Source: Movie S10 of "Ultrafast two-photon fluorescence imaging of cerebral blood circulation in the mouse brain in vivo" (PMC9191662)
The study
The authors add an ultrafast line-scanning module (FACED) to a two-photon microscope and image blood flow in the cortex of head-fixed wild-type (C57BL/6J) mice through a cranial window, awake unless stated otherwise.

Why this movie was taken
It is one of several examples of two-dimensional velocity mapping in vessels where many red blood cells travel side by side, here a venous junction. Right: raw fluorescence image; a dextran-conjugated dye (FITC or Rhodamine B, not stated which) makes plasma bright, and unlabelled red blood cells appear dark. Left: velocity map calculated by SIFT flow, which matches pixels between successive frames; colour gives speed (bar labelled 0.5 to 2.5 mm/s), black arrows give direction and, by length, speed. Values outside a hand-drawn vessel outline are set to zero. Imaged at 1,000 frames per second; printed clock 0.000 to 0.950 s. Stated field 50 µm × 100 µm; no scale bar.

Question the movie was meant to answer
How do the speed and direction of blood flow vary across a venous junction and over time?

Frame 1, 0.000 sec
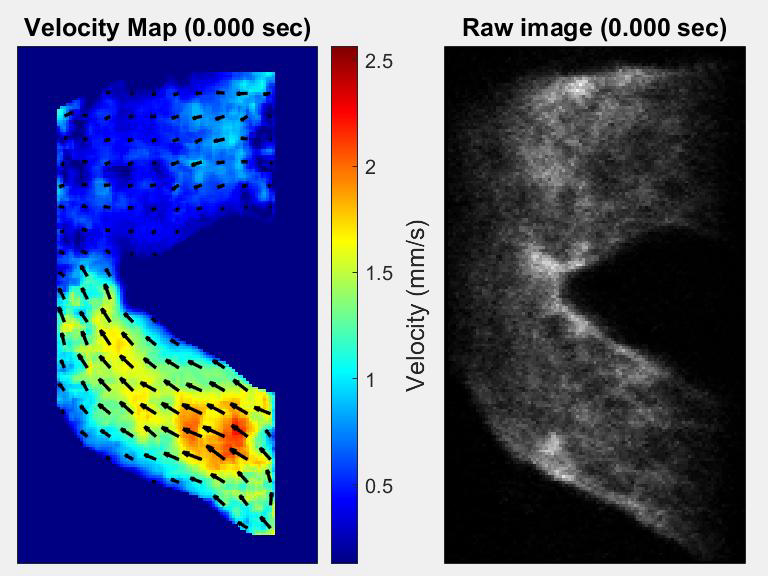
This is a junction of cortical venules, where two endothelium-lined branches, each about 30 µm wide, meet around a wedge of tissue and bring their blood together on its way out of the cortex. Plasma carries the dextran dye, and the unlabelled red cells travel many abreast, giving the lumen its dark mottling. Small pressure differences drive venous flow. At this scale viscosity dominates, so merging streams are expected to stay laminar and mix little. The experiment asks how the two inflows share the junction and whether that changes over a second, including any heartbeat pulsation.

At the start, the inflows are very unequal. Blood in the fast branch heads for the junction at roughly 1.5 to 2.2 mm/s in its core and slows toward the walls, as expected from wall drag. It then steers round the wedge tip. Blood in the other branch moves toward the junction mostly below 1 mm/s, and its speed falls further near the confluence. Its resistance or driving pressure may differ, but the map measures only in-plane motion, so flow tilted in depth would read too slow.

Bright plasma lines the wedge tip and parts of the walls, consistent with a red-cell-poor layer where cells have drifted inward. Both streams head for the open side opposite the wedge, where signal and mapping give out, so the combined outflow cannot be fully judged.

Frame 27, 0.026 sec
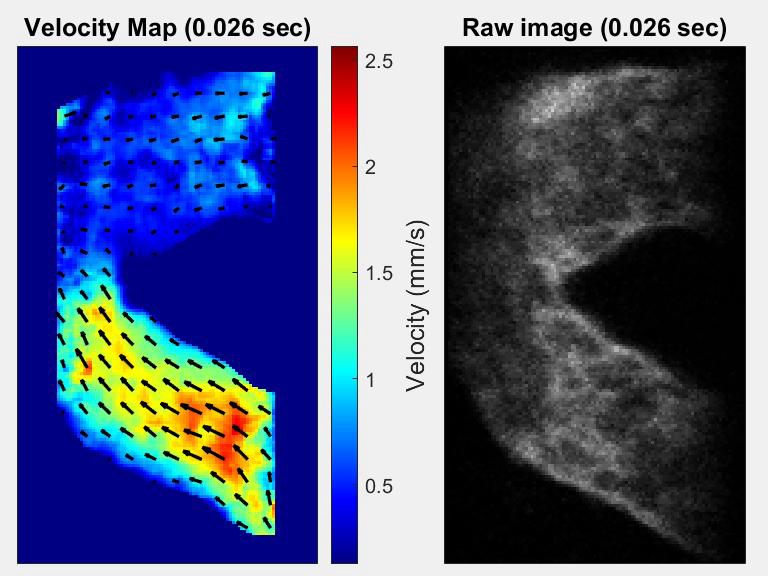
Blood keeps draining through the junction in the same unequal pattern, while the fast branch renews most of its contents. At 1.5 to 2 mm/s its core cells travel about 40 to 50 µm in 26 ms, against roughly 10 to 15 µm in the slower branch at about 0.5 mm/s. The fast blood now arriving is coarser: strands of bright plasma outline dark patches several micrometres across, about the size of one red cell or a small group. Red cells are probably packed unevenly here, with wider plasma gaps, though cell orientation or the depth of the optical slice could contribute.

The fast core lengthens slightly, and speed rises modestly toward the bend and in parts of the slower branch. This could be the start of a cardiac pulse, but the interval is too short to tell. The plasma-rich layer persists along the wedge's fast side even as the cells beside it are replaced, supporting a flow-maintained, cell-poor layer.

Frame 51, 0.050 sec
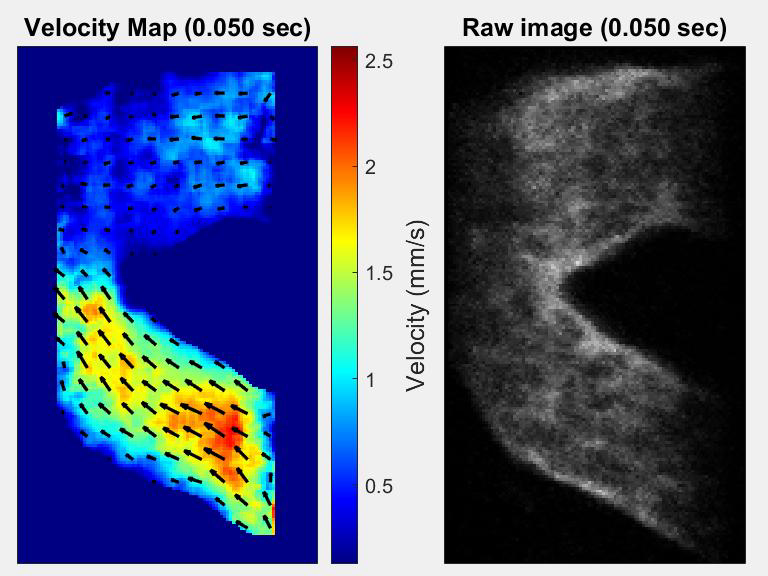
The junction keeps draining unequally while its inflows pass a shallow crest in speed, and its cells are replaced much faster than the flow pattern changes. The fast branch peaks at about 0.03 s, with core speed near 2.2 mm/s, and has begun to ease by 0.050 s. The slower branch is still speeding up then and reaches about 1 mm/s upstream in places. The earlier hint of a cardiac pulse therefore stands, but 24 ms is only about a quarter of a typical awake mouse heartbeat, so one crest cannot establish a rhythm.

Along the wedge's fast side, plasma-rich patches travel toward the tip at about 1 mm/s and are succeeded by others. The bright margin is thus a moving, uneven plasma stream, probably shaped by how red cells happen to pack beside the wall. The coarse strands in the fast branch have given way to finer mottling, so that packing was transient. In the slower branch, a plasma-rich pocket by the outer wall lingers, then fades, consistent with slow clearance or movement out of focus.

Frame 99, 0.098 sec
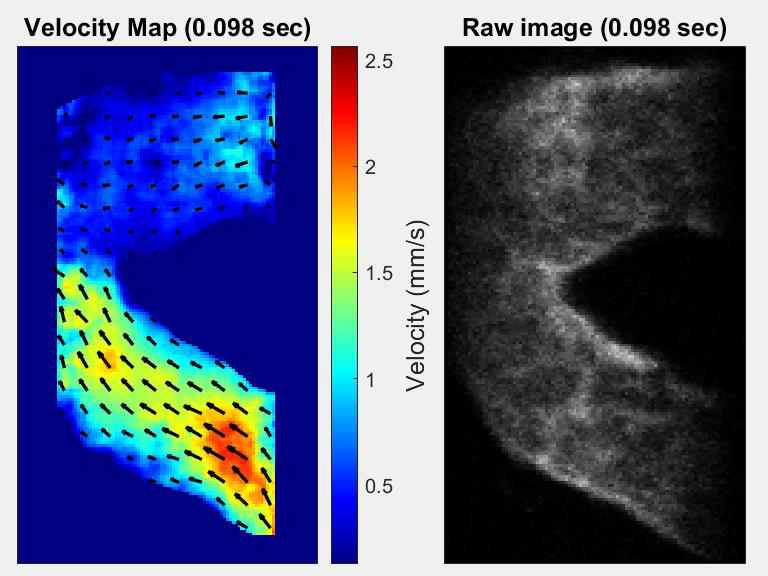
The junction has now drained for about one awake mouse heartbeat (8.1 to 10.6 beats per second in another awake study, PMC12822393), and both inflows have risen and fallen. Blood throughout the fast branch slows by about 10% from its crest near 0.03 s to a low near 0.08 to 0.10 s, and core and bend slow together. The mapped core is already climbing back to about 2.2 to 2.3 mm/s. The red-cell pattern in the slower branch crests slightly later, near 0.05 s, then eases by about 7%, although its mapped upstream end stays near 1 mm/s. A weak cardiac pulse would do this. It would be strongly damped: in an arteriole from the same study, speed swings by roughly 40% from peak to trough about nine times a second.

Beside the wedge, a dense plasma patch moves toward the tip at about 1 to 1.1 mm/s and appears to round it, while new plasma-rich stretches replace it. This matches the slower near-wall flow, as expected for laminar shear.

The plasma-rich zone by the slower branch's outer wall is bright again, so its earlier fading was not lasting clearance. Red cells probably keep entering this sluggish region sparsely as the plasma there is replaced.

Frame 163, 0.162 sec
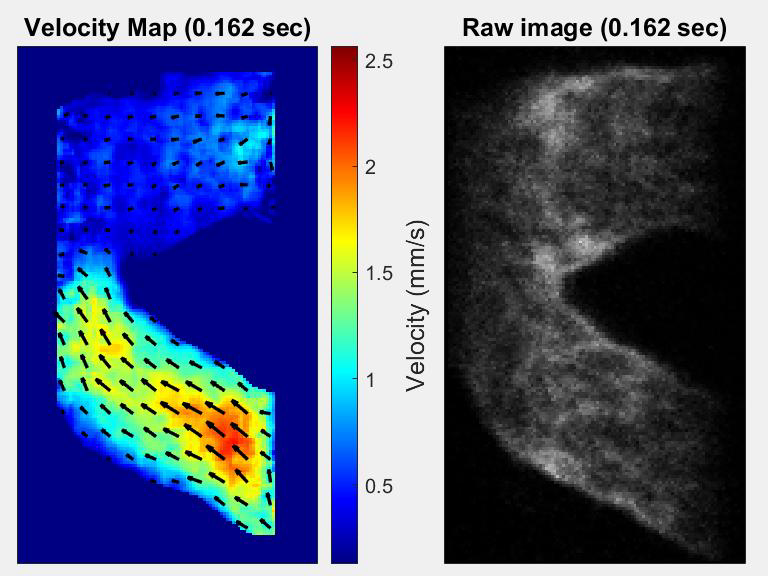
The junction still drains unequally, and both inflows now visibly deliver plasma to the wedge tip. The dense patch on the fast side finishes rounding the tip by about 0.12 s, then moves out between the two streams and fades. From about 0.14 s, a second patch slides along the wedge wall of the slower branch toward the tip at roughly 0.4 to 0.5 mm/s, matching that branch's sluggish flow. In simulations of merging vessels, a cell-free region likewise forms at the tip of the confluence (PMC4735796). The plasma near the slower branch's outer wall is a separate supply: blood there drifts along the branch and slightly toward the confluence, so the tip cannot be feeding it. The bright zone crossing that branch partly reflects stronger detection along that strip of the field.

The fast core quickens again, with its fastest blood briefly near 2.5 mm/s at about 0.12 s, roughly 100 ms after the first crest. It is back near 2.2 mm/s by 0.162 s. The slower branch also rises a little, to about 0.14 s, then slows. A second rise one heartbeat after the first favours a weak cardiac component, though two cycles are few.

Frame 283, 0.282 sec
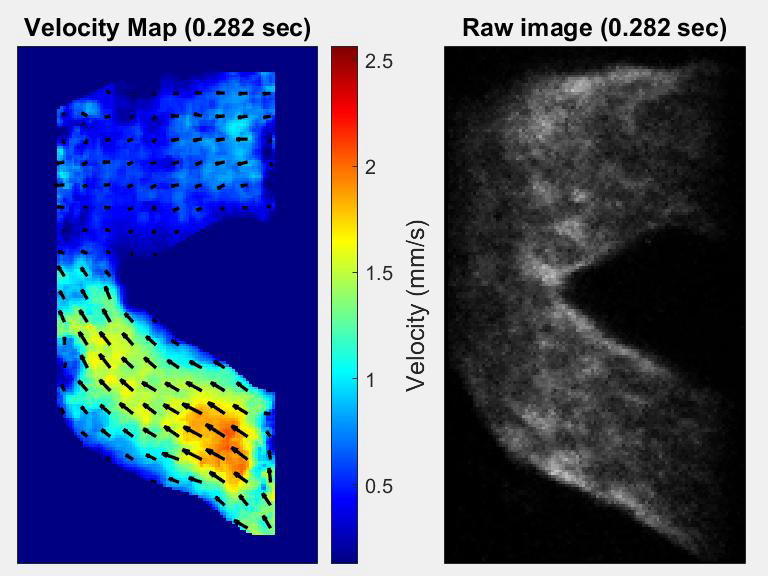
The junction keeps its unequal drainage while its inflows rise and ease again. The fast core crests near 2.2 mm/s at about 0.21 s, then shrinks and drops to about 2 mm/s near 0.28 s, and flow round the bend slows with it. The slower branch speeds up by several per cent to a crest at about 0.23 s and also eases, ending as a broad inflow of about 0.7 to 0.9 mm/s upstream. Because both inflows rise and fall, a common drive fits this interval better than the branches trading shares of one outlet. The fast branch's third crest keeps the roughly 100 ms spacing, supporting a weak cardiac pulse.

Plasma keeps feeding the tip in bursts. A large cell-poor patch lies along the wedge's fast side at 0.20 s, and bright plasma caps the tip 20 ms later, consistent with near-wall transport at about 1 mm/s. By 0.26 to 0.28 s, plasma surrounds a dark pocket about the size of a red cell beside the tip, in the slower branch. It may be a cell lingering near the stagnation point, where the streams meet, or successive cells passing there.

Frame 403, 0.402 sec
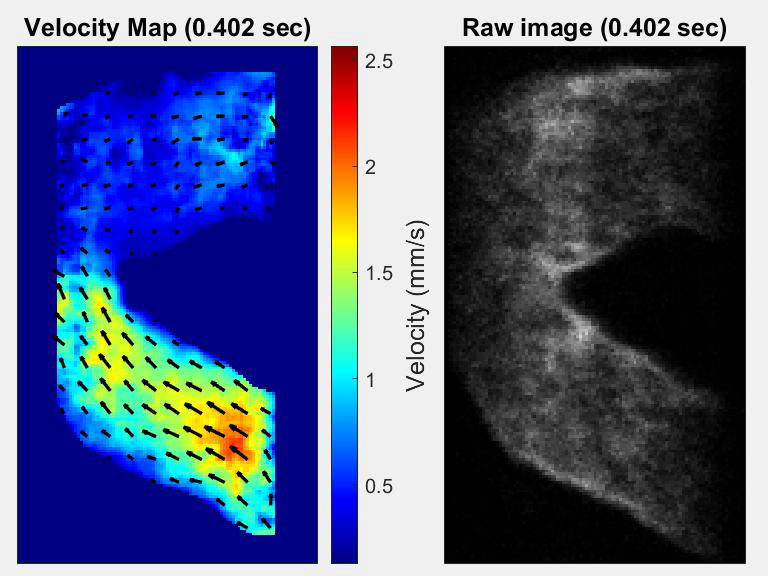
The junction restores its fast inflow, so the easing near 0.28 s was one trough of a repeating fluctuation. The fast branch's core returns to about 2.2 to 2.3 mm/s from 0.30 to 0.34 s, dips to about 1.95 mm/s near 0.37 s, then recovers by 0.402 s. Crests and troughs in this core have now recurred about every 100 ms, which suits a damped heartbeat. Each crest is a little lower than the last, so a slow decline appears to underlie the pulses. The slower branch declines gently too and now runs mostly between 0.4 and 0.7 mm/s, with no clear pulse of its own in this interval. Erratic arrows at its upstream edge are probably matching errors.

In the slower branch, a plasma-rich strand slides along the wedge wall toward the tip at roughly 0.3 to 0.5 mm/s, then bright plasma remains beside the tip from 0.36 to 0.40 s, as expected where near-wall flow approaches stagnation. The earlier dark pocket is gone by 0.32 s, and similar pockets appear later, so successive cells passing there now seem likelier than one trapped cell.

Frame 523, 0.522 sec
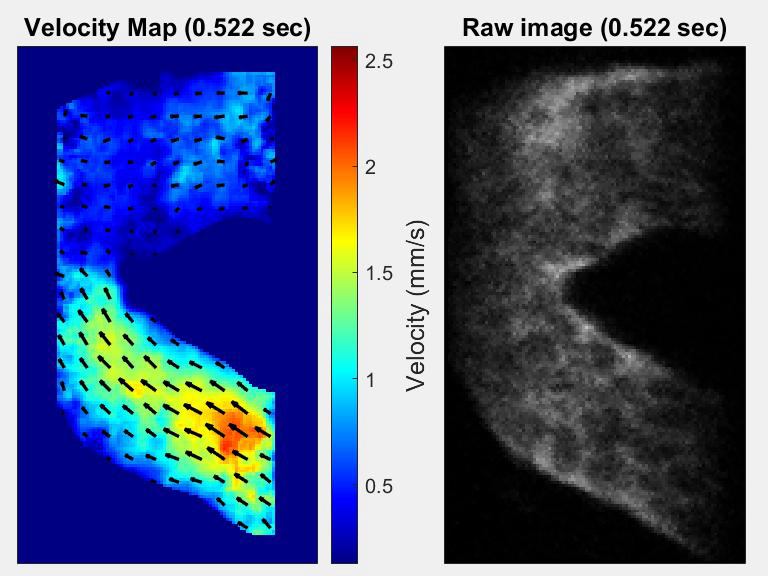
The junction's fast inflow completes another cycle on a falling baseline. The fast core crests near 2.2 mm/s at about 0.43 s, falls to about 1.9 mm/s by 0.48 s, then recovers to about 2.1 mm/s at 0.52 s. Core and bend dip at about the same time, whereas a packing pattern carried from one to the other would arrive roughly 20 ms later. A pressure pulse acting on the whole branch therefore fits best, and the roughly 100 ms spacing points to the heart. The slower branch shows no matching dip and does not compensate, so its own ripple must be weaker or hidden by other fluctuations. Both branches now run clearly slower than at the start.

A plasma patch beside the tip on the fast side is followed within 20 ms by a bright strand reaching between the streams, and a similar strand appears at 0.48 s, supporting an intermittently fed cell-poor seam. By 0.522 s, plasma again outlines dark patches several micrometres across in the fast branch, so looser red-cell packing recurs.

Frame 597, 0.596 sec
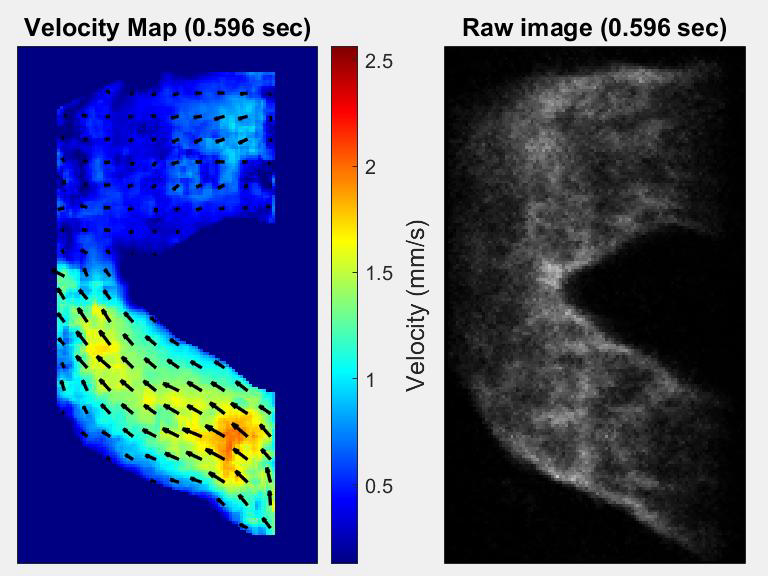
The fast inflow falls and begins another rise, slightly below its earlier level. Its upstream core eases from about 2.1 to 1.9 mm/s by 0.560 s and recovers to only about 2 mm/s, while blood round the bend also reaches a low near 0.57 s and then quickens to about 1.6 mm/s. Blood is incompressible, so a real change in inflow should move both places together, as it does here. The low follows the previous one by about 90 ms, continuing the probable heartbeat rhythm. The larger rebound at the bend may add a local change in red-cell packing. The slower branch eases by only about 2% and shows no distinct pulse.

The wedge tip now receives plasma from both sides. A patch creeps along its slower side at roughly 0.3 mm/s as another nears along the fast side, and a bright cap forms at 0.560 s. By 0.584 s a strand about 10 µm long extends from the tip into the confluence, and by 0.596 s the cap has re-formed, supporting a repeatedly fed cell-poor seam. Loosely packed red cells again fill the fast branch.

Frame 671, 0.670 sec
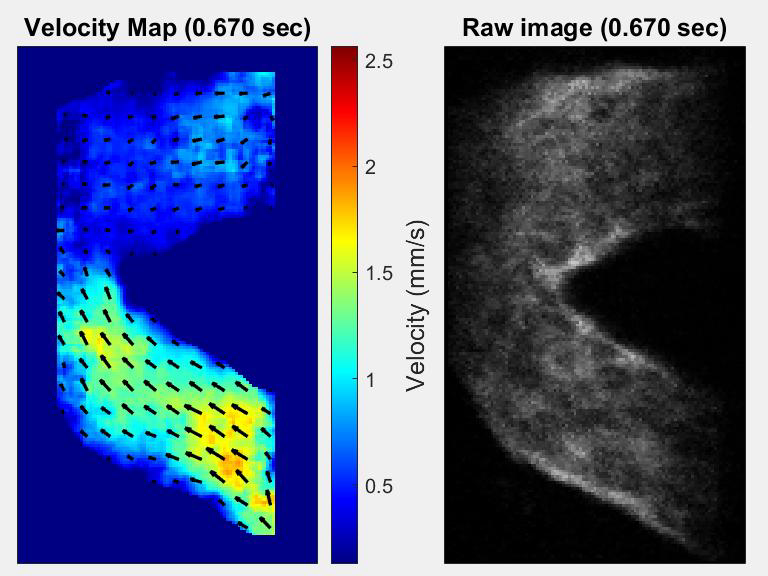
The fast inflow rises and falls as a whole through another cycle. Its upstream core climbs from about 2 to 2.2-2.3 mm/s by 0.620-0.632 s, then eases to about 1.8 mm/s by 0.670 s. Blood rounding the bend follows within a few milliseconds, reaching about 1.8 mm/s before falling to about 1.5 mm/s. Because both places change together, a real change in branch flow is likely. Lows near 0.48, 0.56 and now 0.67-0.69 s are about 80-120 ms apart, close to an awake mouse heartbeat. The slower branch also surges, by nearly 10%, but peaks near 0.66 s as the fast branch is already falling. It does not pulse like this on every cycle, so a local event such as changing red-cell packing probably contributes.

A plasma patch on the wedge's fast side nears the tip within 12 ms, at roughly 1 mm/s. Plasma then caps the tip at 0.644 s and lines the slower-side wall through 0.670 s, keeping the cell-poor seam supplied from both branches. Coarse plasma gaps in the fast branch give way to finer mottling around 0.632-0.644 s, then partly return.

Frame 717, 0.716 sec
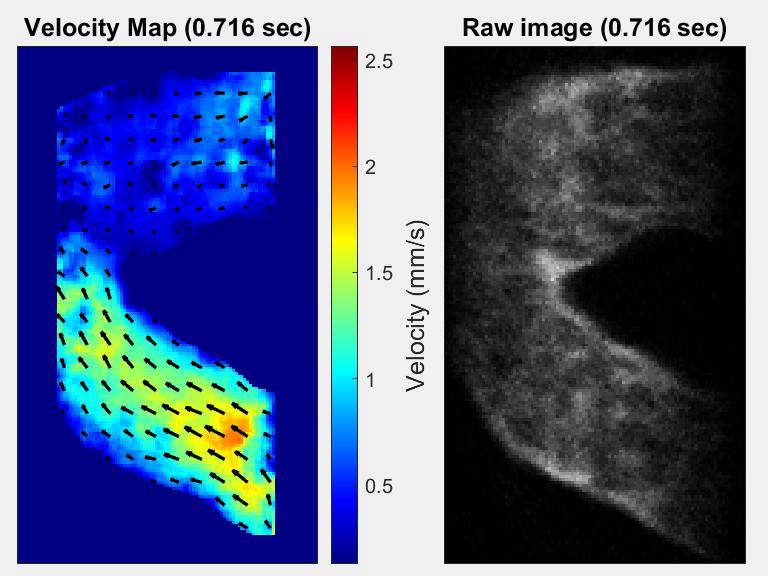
The fast inflow passes its low and recovers on schedule. Its upstream core remains near 1.8 mm/s through 0.700 s, apart from a brief faster spot near the inlet edge, and reaches about 1.95 mm/s by 0.716 s. The red-cell pattern quickens by about 6% in core and bend together, so the whole branch speeds up. The rise falls about 80 to 100 ms after the last one, in keeping with a weak heartbeat, but its crest is again lower than its predecessors. The slower branch loses its recent surge and thins to patchy flow mostly below 0.8 mm/s. Both branches therefore run below their levels of the first 0.2 s, as if a common driving pressure were falling beneath the beats.

At the wedge, a plasma strand leaves the tip into the confluence by 0.684 to 0.692 s and fades. A plasma patch on the slower-side wall shortens, creeps tipward at about 0.3 mm/s and forms a new cap by 0.716 s. The slow near-wall stream thus appears to refill the tip after plasma is carried off into the seam.

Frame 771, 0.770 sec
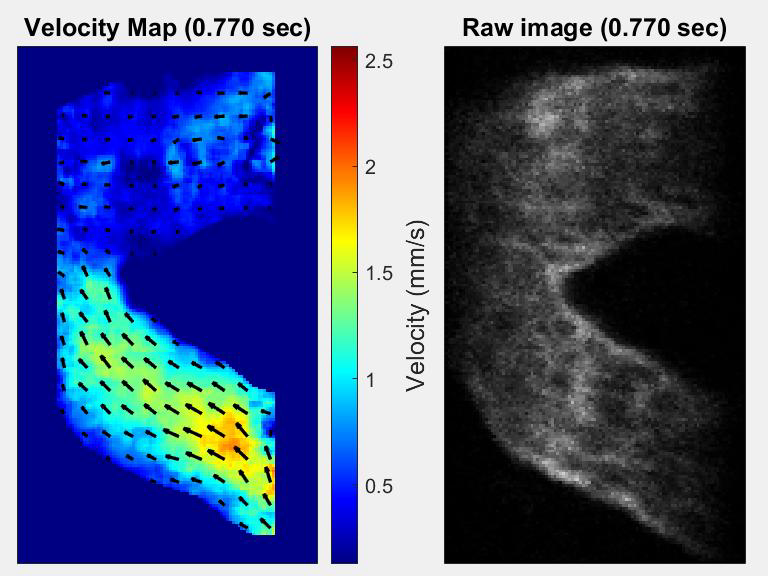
The fast inflow eases again after its crest. Its core stays near 1.9 to 2 mm/s through about 0.75 s and slips to roughly 1.9 mm/s by 0.770 s. Blood rounding the bend slows from about 1.5 to 1.4 mm/s and reaches less far into the confluence. This shared easing comes about 90 to 100 ms after the previous low, again fitting a weak heartbeat component. The slower branch, still mostly below 0.8 mm/s, shows no matching dip; any beat there is too small to separate from its other fluctuations.

Both wedge walls keep delivering plasma. Two successive patches on the fast side slide toward the tip, the second at about 1 mm/s. The tip cap swells by 0.734 s. At 0.744 s a curved plasma band briefly joins it to the slower branch's outer wall, but the band sweeps along the branch at that branch's own speed. It is therefore plasma carried past the tip by the slower stream, not plasma sent from the tip to the wall. A short strand then leaves the tip between the streams and fades, leaving a thin lining by 0.770 s. Plasma again outlines dark patches in the fast branch, so looser packing has returned.

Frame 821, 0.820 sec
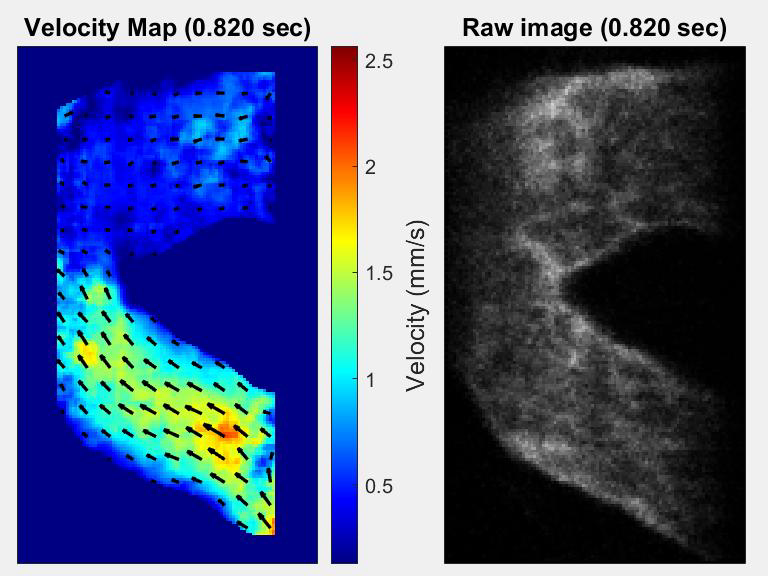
The fast inflow bottoms out and partly recovers. Its core stays at about 1.8 to 1.9 mm/s until roughly 0.80 s, then climbs to about 2 mm/s. Blood rounding the bend also quickens to about 1.5 mm/s, with a spot near 1.7, and reaches further past the tip. Because both places rise together, branch flow probably increased, by about 4%. The recovery comes about 100 ms after the previous one, again favouring a weak heartbeat component. The slower branch barely changes, mostly below 0.9 mm/s, so the rise is not clearly shared.

The seam goes through two cycles of filling and release. A thick cap at 0.778 s gives way to a short strand. Plasma then gathers around the tip while patches slide along the wedge's fast side at about 0.8 to 1 mm/s. A compact cap, already about 6 µm long at 0.812 s, is drawn into a thin strand about 10 µm long by 0.820 s. Its outer end therefore advances at roughly 0.4 mm/s, as the slow, stretching flow just beyond the tip would carry it.

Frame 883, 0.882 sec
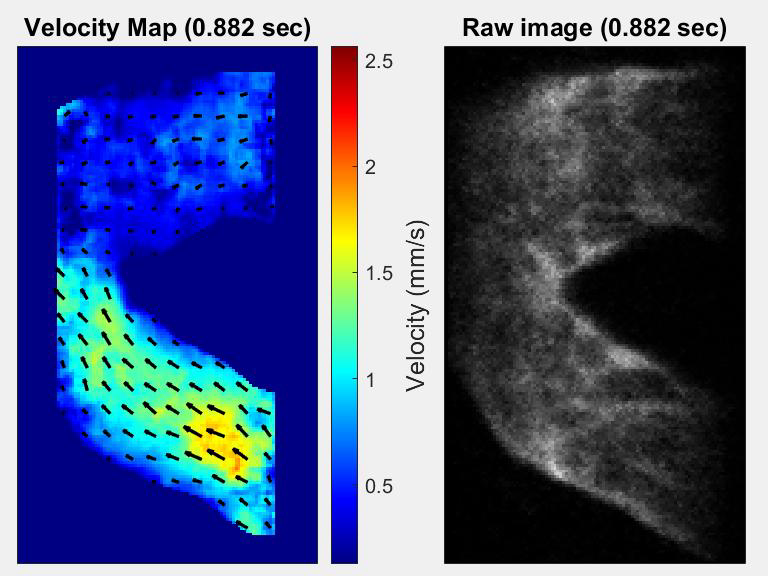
The fast inflow passes its peak and eases again. Its core slips from about 2 mm/s to about 1.8 mm/s by 0.872 to 0.882 s, and blood approaching the bend slows slightly, so a modest fall in branch flow, about 5%, is likely. The low comes roughly 100 ms after the previous one, continuing the probable heartbeat rhythm. The slower branch does not share the fall: it holds near its recent level and quickens slightly, to 0.7-0.8 mm/s upstream around 0.866 s.

The old seam strand fades by 0.840 s and is replaced from both sides. Plasma on the wedge's slower side reaches the tip and extends outward at roughly 0.4 mm/s, while a fast-side patch slides in at 0.6-1 mm/s, leaving a thick cap by 0.882 s. Growth at this speed again matches the slow flow where the streams meet, so plasma delivered along the two walls is enough to explain the seam.

In the fast branch, coarse plasma gaps give way to streaks along the flow, probably from shear drawing out gaps between files of red cells.

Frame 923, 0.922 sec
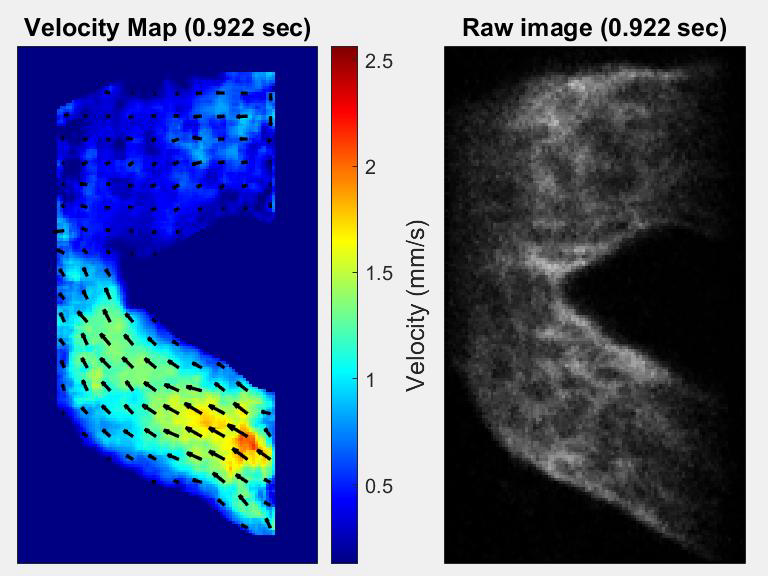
The fast inflow strengthens slightly, making another small crest on a baseline that is still low. The branch's core stays near 1.8 to 1.9 mm/s, then reaches about 2 to 2.1 mm/s close to its inlet by 0.916 to 0.922 s. The map shows little gain at the bend, which remains around 1.3 to 1.4 mm/s, but the red-cell pattern there quickens by a few per cent near 0.91 s together with the core. The crest comes about 90 to 100 ms after the last one and adds modest support for a cardiac rhythm. The slower branch has no matching surge; it slows by about 6%.

Successive plasma patches slide along the wedge's fast side at about 1 mm/s. One nears the tip by 0.908 s, just before a cap thickens at 0.916 s. By 0.922 s, plasma lines the slower wall and projects a few micrometres past the tip, so the seam is being refilled. Plasma again outlines cell-sized dark patches in the fast branch, so looser packing has returned.

